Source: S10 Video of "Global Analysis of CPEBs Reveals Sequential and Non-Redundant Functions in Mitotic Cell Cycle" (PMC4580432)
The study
The authors deplete each of the four CPEB proteins (RNA-binding proteins that bind CPE sequences in the 3'UTR of mRNAs and regulate their translation) one at a time in human HEK-293 cells, and test what each does in the cell cycle.

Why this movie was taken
It is one of a set comparing control cells, each CPEB knockdown, and a reporter with mutated CPEs. Here the cells express an IPTG-inducible shRNA against CPEB4; filming was about two days after induction. They stably carry two reporters: a destabilised GFP (half-life about 2 h) with a CPE-containing cyclin B1 3'UTR, and a destabilised RFP (half-life about 8-12 h) with a control 3'UTR. Brightness reports the amount of each protein. Live spinning-disk confocal imaging, stated as one image every 10 min; no clock or scale bar is visible. Two greyscale panels sit side by side, apparently the same field in the two channels; they are unlabelled, so which is GFP and which RFP is unsure.

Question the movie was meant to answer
In CPEB4-depleted cells, does the brightness of either reporter change over time in individual cells, and is any change related to cell division?

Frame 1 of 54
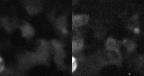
These HEK-293 cells carry two reporter mRNAs that ask how much protein a 3'UTR allows to be made. The GFP transcript ends in the cyclin B1 3'UTR, whose CPEs recruit CPEB proteins. Elsewhere, CPEBs can hold such mRNAs silent or, after phosphorylation, promote poly(A) tail lengthening and translation, which helps time cyclin B1 synthesis for mitotic entry. The RFP transcript has a control 3'UTR. Because GFP has a half-life of about 2 h, its level should follow synthesis fairly closely, whereas RFP, at 8-12 h, averages over much of a cycle. A fall in RFP would therefore lag, and slow GFP maturation would blur quick rises. With CPEB4 being depleted, the test is whether the CPE reporter still changes around division.

At the start most cells hold little of either reporter, and the amounts differ between neighbours. One cell is moderately bright in the left channel but barely detectable at the matching place in the right, so the two proteins do not simply scale together; differences in expression or cycle stage could explain this. A very bright body at the left edge and a small compact one at the right appear in both channels, probably rounded or dying cells or fragments. No cell is recognisably dividing, and one frame cannot show which levels are changing.

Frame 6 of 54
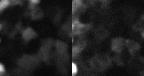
The moderately bright cell probably begins to accumulate reporter over these roughly 50 minutes. It brightens by about a fifth in the left channel, and its summed signal rises by about as much, while its outline turns from oval to angular, as expected of an attached interphase cell pulling on its neighbours. It does not round up, and no cell visibly divides. A gain in total is harder to explain by thickening alone, but a cell settling better into the focal plane would look the same. The paired cells in the right channel stay about equally bright as they change shape.

The steadiness of those other cells is only weak evidence for steady translation. If synthesis had stopped, GFP would lose only about a quarter of its protein in this time and RFP less than a tenth, which is hard to see in cells this dim.

The brighter cells now at the upper edge have not clearly made new reporter; they enter mostly because the whole field shifts. The small compact body moves toward the right edge faster than the cells around it, so it is probably a loosely attached fragment or dying cell.

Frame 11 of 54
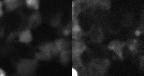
The moderately bright cell keeps gaining left-channel reporter while its outline tightens: by about 100 minutes it is some 40% brighter than at the start and holds nearly half as much again in total, so thickening alone is an unlikely cause. Its faint right-channel counterpart also seems to gain, so this looks more like general accumulation, or better focus, than a change in one mRNA.

The other cells stay in interphase-like shapes near their earlier levels while their attachments rearrange. The two paired cells draw apart. One becomes compact and round in both channels, then within about 20 minutes is irregular again, while its partner also tightens briefly. This is probably contraction and respreading: mitotic rounding usually lasts longer, and no daughter pair appears. Both signals look slightly stronger while that cell is compact, as expected if the same protein fills a thicker cell.

By now GFP without resupply would have lost over 40%, RFP only about 10-15%. Since neither channel falls that far in the cells that can be followed, the CPE reporter is probably still being translated despite CPEB4 depletion.

The small body re-enters, then turns back, fitting a loosely attached fragment or dying cell.

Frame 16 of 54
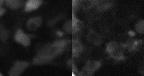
The cells keep remodelling their attachments, and none visibly divides. The moderately bright cell goes from compact to elongated over the last 30 minutes or so, and the dim cells near the small body merge in outline into a long, stretched band, as expected of interphase cells spreading and pulling on neighbours. A cell near the lower edge looks rounder for about 20 minutes, then turns angular again without producing two daughters, so contraction and respreading is more likely than a completed mitosis.

In the right channel, the tapered cell broadens and its bright edge patch fades, probably as thickness evens out rather than through protein loss. One dim cell in the left channel now has a darker centre, perhaps an organelle or nucleus holding less reporter.

By 150 minutes, unsupplied GFP would have lost nearly 60%. The trackable cells show no such fall in either channel, which strengthens the case for continued CPE-reporter translation, though without a division its cell-cycle dependence remains untested.

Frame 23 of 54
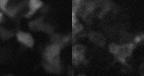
The dim cells beside the small body pull their long, stretched band into a shorter, broader mass over about 70 minutes, while their right-channel counterparts close up into a roughly triangular cluster with thin processes at its lower edge. Attached cells probably do this by retracting and re-extending protrusions. No cell here shows sustained rounding followed by two daughters, so division is not the likely cause. In the left channel this mass looks slightly brighter, with no matching rise in the right, but gathering thickens cells and the change is too slight to call.

The moderately bright cell bends, then tightens into a polygon and goes on gaining left-channel signal, about 15% in both brightness and total since frame 16, and about 75% in total since the start. The neighbour at the upper edge shows no such climb, so a drift in exposure across the field is not the reason. Net synthesis in a growing cell is probable.

By 220 minutes, unsupplied GFP would have lost about 70%, and RFP about 20-27%. Whichever channel is GFP, the followed cells show no such loss, so its synthesis probably continues with CPEB4 depleted. Whether that synthesis varies with division remains untested.

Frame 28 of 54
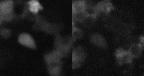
The moderately bright cell rounds from a bent form into a smooth teardrop and reaches its highest left-channel level so far: about 60% brighter than at the start, with nearly twice the total signal. About 10% of the brightness came in this interval, when its right-channel counterpart also becomes clearer, by about a quarter. Thickening explains part of this latest step in both channels. The slower climb before it looks like accumulation, and since the right channel has gained at least as much, it does not single out the CPE reporter.

The cell at the upper edge retracts its long tail over about 40 minutes, then within a single 10-minute step pulls into a compact, lumpy body. This could be the start of mitotic rounding, but contraction or early death with blebbing would look similar, and no daughters are visible. Its left-channel signal rises sharply in that same step, and the matching place in the right channel also becomes more distinct. Translation and fluorophore maturation are unlikely to act so fast, so the reporter already present has probably been gathered into a thicker cell.

The mass beside the small body stretches out and loses its slight brightening, which favours thickness over new synthesis there. One right-channel cell in the cluster rounds up for about 10-20 minutes, then becomes irregular without dividing.

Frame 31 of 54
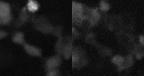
The moderately bright cell divides, giving the first clear division here. It elongates within 10 minutes, is two daughters joined at a narrow waist by the next image, and 10 minutes later the daughters are spreading while still linked, probably by a midbody bridge. This pace fits anaphase, furrowing and early respreading, so the smooth teardrop before it was probably the mitotic cell.

Both daughters carry signal in both channels, as expected when cytoplasm is shared out. They are about a third dimmer than the mother in the left channel, yet the pair together hold only about 13% less than she did, over a larger area, so spreading explains most of the dimming. The summed right-channel signal is unchanged. Without synthesis GFP would lose about 16% in 30 minutes and RFP 3-4%, so a brief pause in GFP synthesis is possible, but the left-channel loss is too small to prove one. The division ends a climb of over four hours in which the mother's left-channel total nearly doubled. Her right-channel signal climbed too, so growth before division explains it better than a rise in CPE-driven translation alone.

The upper-edge cell stays compact, lumpy and bright without resolving into daughters, so arrest, slow mitosis or death all remain possible.

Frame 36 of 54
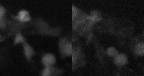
The two daughters settle back into interphase shapes. Over these 50 minutes they become tapered and angular, probably re-forming adhesions, and stay linked by a thin connection. Their summed left-channel signal stays level or rises slightly, whereas unsupplied GFP would lose about 25%, so this cell gives no sign of a marked post-mitotic drop.

The upper-edge cell holds its compact, bright form for about 70 minutes, then within 10 minutes dims in the left channel and extends a side process, while its right-channel counterpart widens. Its area grows as its brightness falls and its total changes by only about a tenth, so the cell has spread thinner rather than lost its reporter. One image cannot tell a brief change of grip from the start of respreading after mitosis, and no daughter pair resolves.

In the lower cluster two right-channel cells round into a touching pair. Only the larger has a clear left-channel match, whereas sisters should inherit both reporters, so they are probably neighbours rounding together.

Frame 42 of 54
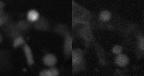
The upper-edge cell rounds up completely: within 10 minutes it draws in its side process and becomes a smooth sphere, then stays one for about 50 minutes without a furrow or daughters. Mitotic rounding, perhaps with a delay, fits, but so does detachment before death. The left-channel signal rises in that same step and the right becomes more distinct, then both stay roughly level, so thickening explains the jump better than a translation burst.

The daughters remain in close contact; one stretches into a rod while the other stays short and angular. About 110 minutes after they spread, unsupplied GFP would have lost nearly half, yet their summed left-channel signal is slightly higher than just after division. If that channel is GFP, its synthesis probably continues after division.

The two round right-channel cells part briefly and touch again. Both stay round for an hour, and the smaller still lacks a left-channel match, supporting neighbours rather than sisters. The larger now loses about a tenth of its left-channel brightness while its right-channel level and size hold, so here the two reporters begin to separate without a shape change to explain it.

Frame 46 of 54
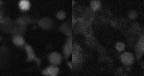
The upper-edge cell is still a smooth sphere about 90 minutes after it rounded up, with no furrow or daughters. An unperturbed mitosis in cultured human cells usually takes about an hour, so delayed mitosis or detachment before death becomes likelier. Its steady size makes thickness less of a confounder: unsupplied GFP would have lost about 40%, yet its left-channel level stays roughly constant. If that channel is GFP, either synthesis or impaired degradation in a failing cell could sustain it; RFP would lose only about 8-12% anyway.

A dim cell below the sphere draws in from a spread band and becomes round over about 40 minutes, with little change in either reporter, so it may be entering mitosis.

One daughter becomes compact and rounder while its sister pushes a branched process toward the lower cells, which repeatedly look like one lobed body or two. About 150 minutes after the daughters spread, unsupplied GFP would have lost nearly 60%; neither daughter shows such a drop.

The two round right-channel cells separate and approach again without dividing, and the larger keeps losing left-channel signal, now about a quarter down in 100 minutes, while its right-channel level changes little. A new dim sphere appears within one 10-minute step in both channels, probably a loosely attached cell drifting in, as the bright sphere keeps its size.

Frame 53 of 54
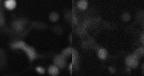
The dim cell below the small sphere probably divides, and unlike the bright sphere it does so cleanly. After staying round since before this interval it becomes two faint bodies within one 10-minute step, and these move apart and flatten. They are fainter than the mother in the left channel, but unsupplied GFP would lose only about 6% per step, so respreading probably explains most of it. Its level was steady while round, so neither reporter surges before this division.

The bright sphere remains undivided about 160 minutes after rounding, making prolonged arrest or detachment likelier than ordinary mitosis. The larger lower round cell also stays roundish and undivided; its left-channel level is now about a third below that when it rounded, with the right-channel level unchanged.

The lower lobed body resolves into two unequal compact bodies that touch again, then part. They had already looked like two before merging in outline, so separate cells or fragments are likelier than a fresh division.

The small right-only cell leaves its larger neighbour and moves beside the lower daughter, so the right-channel gain there is not the daughter's own. The daughters now join end to end in a curved band. About 220 minutes after spreading, unsupplied GFP would have lost about 70%, yet their left-channel level is level or slightly higher. If that channel is GFP, translation probably continues well beyond division.

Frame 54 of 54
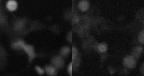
The small dim sphere near the upper cells all but vanishes from both channels within one 10-minute step. Degradation would remove only about 6% of GFP and 1% of RFP in that time, so the cell probably drifted away or out of focus, supporting the loosely attached cell proposed earlier.

The bright sphere is still undivided about 170 minutes after rounding, only slightly dimmer, so its fate stays open. The sister daughters remain joined end to end, with a slight notch between them and a similar left-channel level. The round right-channel body over the lower daughter is the small right-only cell that migrated there; it keeps its own reporter and is not a change in the daughter. The lower unequal pair close up again, without settling whether they are related.

Over nearly nine hours, the one clearly followed lineage nearly doubles its summed left-channel reporter before division, then shares it between daughters that hold or slightly exceed it. The right channel climbs in parallel before division. This looks like accumulation with growth and continued synthesis, with no sharp, CPE-specific pulse at division. If the left channel is GFP, CPE-reporter translation probably continues without CPEB4, but one lineage over less than a full cycle cannot exclude modest periodicity.

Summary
In these HEK-293 cells, the 3'UTRs set how much reporter is made and protein half-lives set how fast a change becomes visible. With CPEB4 being depleted, a cell-cycle-linked change in translation should appear mainly in short-lived GFP, which carries the CPE-containing cyclin B1 3'UTR.

For the first 270 minutes most cells contract and respread with no large reporter changes, but the moderately bright cell slowly accumulates reporter: its left-channel brightness rises about 60% and its summed signal nearly doubles, with a parallel rise in the fainter right channel. It divides at about 280-300 minutes. Its daughters are a third dimmer, but together hold only about 13% less, so spreading explains most of the dimming. They keep or slightly raise that total until 530 minutes while staying close together.

A neighbour compacts and brightens abruptly at about 270 minutes, becomes a smooth sphere at about 360 minutes and stays bright and undivided to the end, in prolonged mitosis or before death. A lower cell also stays round for about 200 minutes; its left-channel level falls by a third while the right holds. A dim cell rounds at about 420 minutes and probably divides at 500 minutes. Most abrupt brightness changes accompany shape changes, so redistribution and thickness explain them better than synthesis or degradation.

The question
The movie answers this partly. Individual cells do change. The clearest case is the mother (frames 1, 11, 23, 28), whose left-channel signal climbs before division and whose daughters (frames 31, 42, 54) show lower brightness but nearly the same total. Because the right channel climbs at least as much, this is not evidence for a CPE-specific rise; growth, rounding or focus could contribute. Over about 230 minutes after division, unsupplied GFP would lose more than 70%, yet the daughters lose none. If the left channel is GFP, the CPE reporter is probably still translated without an obvious mitotic pulse. If it is RFP, the daughters' GFP is too faint to judge. In the study's control movie, both channels roughly double in mean brightness and fall again as the cell cluster contracts and respreads, so mean brightness alone is a poor guide there too. One clear lineage, less than a cycle, leaves modest periodicity and CPEB4's role unresolved.

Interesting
1. The bright cell stays spherical for about 170 minutes without dividing, and a lower cell stays round even longer. This could be mitotic arrest from CPEB4 loss, or detachment before death. Elsewhere CPEB4 is activated in M phase (PMC5089860) and is needed for mitotic exit in HeLa cells (PMC5120223). In the study's histone movie of CPEB4-depleted cells, one nucleus stays condensed for at least 60 frames while a neighbour segregates its chromosomes normally. I am confident of the prolonged rounding here, but not of its cause. Histone imaging with a death dye, compared with uninduced and CPEB4-rescued cells, would separate these.

2. The reporters can differ within and between cells. The lower round cell loses a third of its left-channel signal at steady right-channel level, while the left-channel signals of the bright sphere and the daughters do not fall comparably, so bleaching is unlikely. A small round cell is visible only in the right. Reduced translation of one mRNA could explain the first, transgene silencing the second; both are guesses. Single-molecule RNA FISH for both reporters, with a cycle marker, would test them.

3. The sister cells stay joined or touching for nearly four hours after furrowing. Late abscission is possible, but simple adhesion is equally plausible, so confidence is low. Membrane and midbody markers, or photobleaching one sister to detect cytoplasmic exchange, would distinguish them in control and depleted cells.

